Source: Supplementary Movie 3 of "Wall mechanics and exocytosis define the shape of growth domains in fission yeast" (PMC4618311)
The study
The authors combine live imaging, quantitative image analysis and mechanical modelling to ask how the walled, rod-shaped cells of Schizosaccharomyces pombe get their shape, and how wall mechanics and growth-related proteins contribute.

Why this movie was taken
It illustrates the wall-labelling method. Fluorescent quantum dots (Qdots) are attached to the outside of the cell wall through biotinylated lectin and serve as marks on the wall. The cell also expresses GFP-Bgs4, a tagged β-glucan synthase (a cell wall synthesis enzyme). Left: Qdots; middle: GFP-Bgs4; right: transmitted light. The fluorescence appears with inverted contrast, so dark means more signal. Images were taken every 8 min for 200 min (clock at lower left), each by optical axis integration over the two most equatorial microns of the cell. The length of the white scale bar is not stated for this movie (5 µm in companion movies).

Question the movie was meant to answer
As the cell grows, what happens to the Qdot marks on its wall, and where is GFP-Bgs4 over the same period?

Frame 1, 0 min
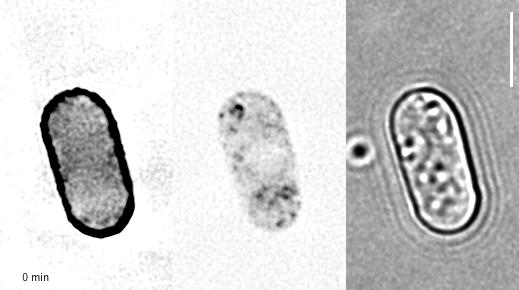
A fission yeast cell is a turgor-inflated rod held in shape by a thin wall of glucans and galactomannan. In growing cells, wall expands mainly at the tips: the Cdc42 polarity system and actin cables direct secretory vesicles there, delivering synthases such as Bgs4, which makes β-glucan from the plasma membrane, while turgor stretches the wall. The flanks normally extend very little. Lectin probably holds the Qdots on the wall's galactose-bearing outer layer, so they mark wall already present at labelling. Wall added or stretched later should dilute or break that coat, and GFP-Bgs4 shows whether the synthase sits at the same sites.

The cell is a single short rod with no septum, so it is in interphase and probably early in its cycle. Qdots form a continuous coat around both poles and sides, so no region yet stands out as new wall. GFP-Bgs4 is not focused into a cap at either tip. It sits mostly in internal puncta, with a compact cluster near one pole and scattered spots toward the other, over a faint outline. These are probably Golgi, endosomal or vesicle pools, so polarized growth may be weak or paused, perhaps after division or handling; one frame cannot show growth.

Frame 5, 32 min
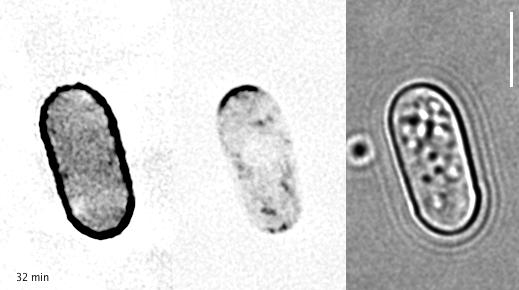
The cell has polarized: it has gathered Bgs4 at the pole that held the compact cluster and begun tip growth there. Over the first 16 min the synthase stayed in shifting internal puncta, with a transient patch on one flank. By 24 min it lined the pole membrane in two patches, and by 32 min these had merged into a strong cap skewed toward one shoulder. Internal puncta became sparser, as expected if actin-guided vesicles were delivering Bgs4 to a Cdc42-marked zone, though neither is imaged here.

That pole has advanced slightly, while the other has barely moved and carries only small Bgs4 spots. The shoulder in the outline near the quiet pole is probably a birth scar, making this the old-end-first growth typical of young fission yeast. The Qdot coat at the capped pole looks thinner but unbroken, so little wall has expanded yet. The earlier suspicion of weak or paused polarity now looks right.

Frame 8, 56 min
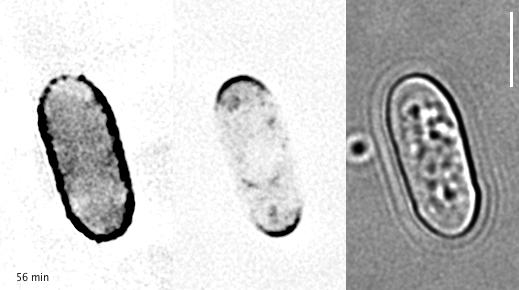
The cell has become bipolar in both synthase and growth. Measured against marks on the old flank wall, each pole has advanced by about 5% of the starting length since 32 min; the whole cell also drifts toward the first pole, which hides part of the second pole's movement. At the first pole the Qdot coat, merely thin before, has broken into separate dots beneath the Bgs4 cap. Turgor is probably stretching this wall while new glucan is added from inside, spreading the old marks apart. The gaps run from the shoulder where Bgs4 first concentrated to the apex; the opposite shoulder, which the cap has only recently approached, is still densely coated. The Qdots thus record accumulated expansion, whereas Bgs4 shows the current site.

At the other pole, the small spots had become a cap by 40 min, and this end, nearly still before, began to advance at about that time. Synthase arrival and growth therefore coincide here to within a frame or two. Its coat is still unbroken, probably because it was thicker at the start and is displayed at saturation, so moderate thinning would not show. This could be new-end take-off, but so soon after the first cap, and in so short a cell, staggered recovery of both poles from handling is also possible. The flanks keep their coat.

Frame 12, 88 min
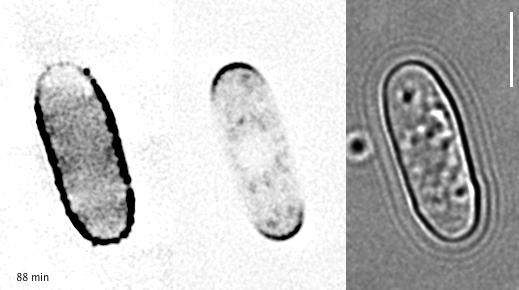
Both poles are elongating, with the first in the lead. Against the old flank marks the first pole has advanced by about 8% of the starting length since 56 min and the second by a little over half as much. A faster old end is typical of fission yeast even during bipolar growth (PMC13741952), which fits the first pole being the old end. It advances as a rounded dome of similar width, and its Qdot marks go from separate dots to a faint, nearly bare outline beneath the Bgs4 cap. The flanks stay densely labelled, so general bleaching or shedding cannot explain this; the old coat has probably been spread over newly expanded wall.

On the far shoulder, a bright mark that began close to the apex lags behind the advancing tip and by 88 min is separating from the flank coat. Expansion thus reaches this shoulder too, and wall leaves the dome to become side wall. The Bgs4 cap, off-centre at 32 min, now spans the dome almost evenly about the cell's axis.

The second pole keeps its cap, and its coat is thinner but still continuous. Two capped poles growing at different speeds suggest that synthase presence alone does not set the expansion rate; delivery, activity or wall stiffness may limit it. A Bgs4 arc across the cell at 80 min is gone by 88, so it was probably trafficking membrane, not a septum.

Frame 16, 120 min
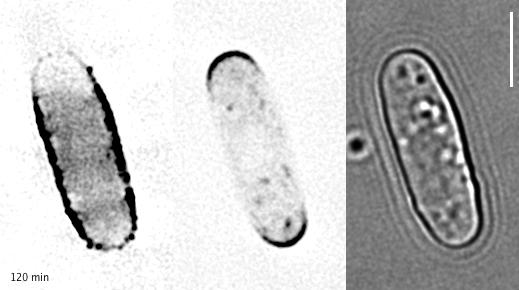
The second pole's growth has now become visible in its coat. Its Qdot layer, continuous at 88 min, thins and gaps from 96 min, and by 120 min its apex is a beaded line with denser marks left at the shoulders. The Bgs4 cap sits over the thinned wall and looks stronger, and against the old flank marks this pole has advanced about 60–80% as far as the first over these 32 min. The cap was in place by 40 min, so about an hour separated synthase arrival from clear coat breakup, but the pole was already advancing through that hour. The delay therefore is not a pause in growth: a dense coat must be spread over a good deal of new wall before gaps show. The stronger cap may mean more delivery of synthase to this end.

The first pole keeps lengthening as a dome of almost constant width, pulling its Bgs4 cap forward. The shoulder mark and the flank coat's edge stay nearly in place as the tip moves away, so wall left behind appears to stop expanding. A faint Bgs4 band across the cell at 112 min is gone by 120, again without a septum.

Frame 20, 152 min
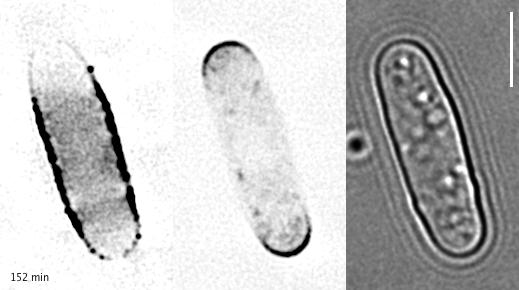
The second pole has caught up in speed: over these 32 min it advances as far as the first, about 7% of the starting length each, so the cell now elongates from both ends at comparable rates. Its beaded Qdot coat opens into a gap at the apex under the Bgs4 cap by 152 min. The remaining dots spread apart and shift outward onto the shoulders as the dome enlarges, as expected if turgor stretches the apical wall while new glucan is inserted, passing older wall toward the sides.

The first pole keeps growing, but its Bgs4 cap looks thinner and lighter than at 120 min, while the second pole's cap stays strong. The two tips may be sharing a limited supply of Cdc42 activity or vesicles, though neither is imaged and the fading is modest. At the first pole, the shoulder mark and the flank coat's edge have not moved, so the side wall at the base of the new growth no longer extends. Bgs4 puncta come and go without forming a septum, so growth continues.

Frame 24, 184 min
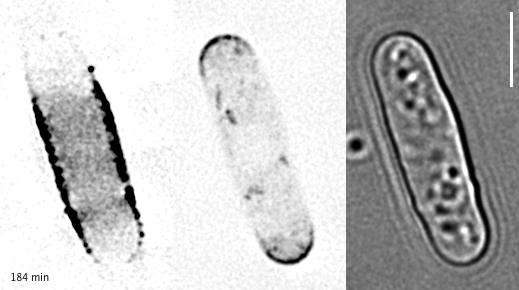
The cell is still elongating from both ends, but more slowly, and its Bgs4 caps are weakening. Both tips advance by similar small steps, about 5% of the starting length each since 152 min compared with about 7% over the previous 32 min. At the second pole the Qdot gap widens across the apex: the last apical dots fade or leave focus, while a shoulder dot shifts outward but hardly along the axis, as expected when dome wall becomes side wall. The shoulder mark and flank coat's edge behind the first pole stay put, so the older cylinder remains stable.

By 184 min Bgs4 forms a thin, patchy line at both tips, with elongated puncta along the flanks and toward the middle. If caps were only sharing a fixed supply, as I suggested, one should gain as the other fades, yet both lose signal. A general decline in polarized delivery fits better, perhaps as this long cell nears mitosis, when fission yeast stops elongating (PMC3507836). The changed focus from 176 min could contribute; bleaching is less likely, because the Bgs4 signal inside the cell holds steady. In fission yeast, Bgs4 later moves to the division site, but no medial ring or septum is visible here.

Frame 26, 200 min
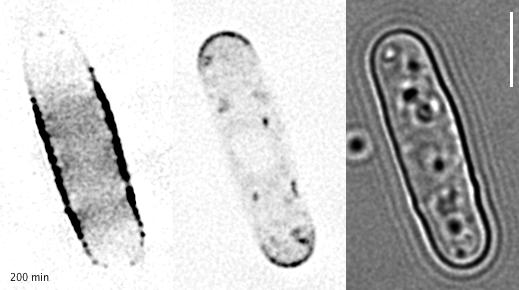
The cell is still in slow bipolar growth when the movie ends. Both tips edge outward over these 16 min by about 2% of the starting length each, and Bgs4 still lines both. The cap at the first pole, patchy and off-centre at 184 min, dips at 192 and then recovers, spanning the apex more evenly; shifting focus may explain part of this. The second pole's cap goes on weakening, so delivery to the tips may indeed be falling as growth slows. Bgs4 outlines a single pale, round zone at mid-cell, probably the nucleus excluding the membrane protein. With one such zone and no medial ring or septum, the cell shows no sign of division.

The first pole's shoulder mark and flank coat edge remain fixed. At the second pole, faint dots are again visible around the apical gap, so some marks that had faded there had probably only left focus.

Overall, old wall persists as a labelled cylinder between two nearly bare ends, where Bgs4 concentrates. This supports growth by local expansion at the tips. At each pole Bgs4 gathered at about the time elongation began, although two capped poles could grow at different speeds.

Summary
A fission yeast cell is a turgor-inflated rod that lengthens by expanding its wall at the tips, with synthases such as Bgs4 supplying glucan from the plasma membrane. At 0 min this cell carried a continuous Qdot coat, and Bgs4 lay mostly in internal puncta. It polarized by 24–32 min, gathering Bgs4 at one pole, where the coat broke into dots by 56 min. That pole then advanced as a dome of nearly constant width, leaving almost bare new side wall behind it. The second pole gained a Bgs4 cap by 40 min and began to advance at about that time. Measured against marks on the old flank, it moved a little over half as fast as the first pole from 56 to 88 min and equally fast by 120–152 min; its coat thinned and gapped only from 96 min. Growth then slowed and both caps weakened, though it was still bipolar at 200 min, with the cell about 1.7 times its starting length. No medial ring or septum appeared.

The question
Old marks stay on the flanks while the growing ends lose their dense coat. At both tips the coat thins, breaks into dots and spreads toward the shoulders (first pole, about 40–88 min; second pole, 96–152 min). The flank coat and shoulder mark hardly shift from 120 to 200 min. Bgs4 is mainly internal at 0 min, then lines the same tips, from 24–32 min at the first pole and 40 min at the second, with transient puncta elsewhere. For this cell the answer is clear. The cause is only partly resolved: the movie cannot separate stretching from new wall insertion, or show that Bgs4 drives expansion.

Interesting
The coat is a late reporter of growth at the second pole. The first pole's coat broke after an advance of about 7% of the starting cell length, the second's only after about 15%, almost an hour after Bgs4 arrived. I am confident that the second pole was already advancing in that hour, because old flank marks give a reference free of whole-cell drift. Its coat was thicker at the start and is shown at saturation, or its expansion may be spread over a wider area. Sparse Qdots, imaged without saturation and tracked singly, would separate these.

At the first pole, Bgs4 first gathered to one side of the apex (24–32 min), and the coat on that side opened earlier. From about 48 to 144 min the cap was nearly symmetric about the cell's axis, and by 88 min both sides were cleared about equally far, apart from one lone mark. Off-centre synthase may thus decide where expansion starts; I am only moderately sure, from one cell. Recruiting Cdc42 off-axis by light while tracking marks would test it.

The flank coat shows a narrow break beside the probable birth scar, visible from about 80 min, with a fainter one at the same level on the other flank at 160–176 min. This fits a scar ringing the cell. The scar edge may yield slightly, or may simply have bound fewer Qdots. I am unsure. Measuring mark spacing across scars in three dimensions, alongside a fixed wall stain, would distinguish these.

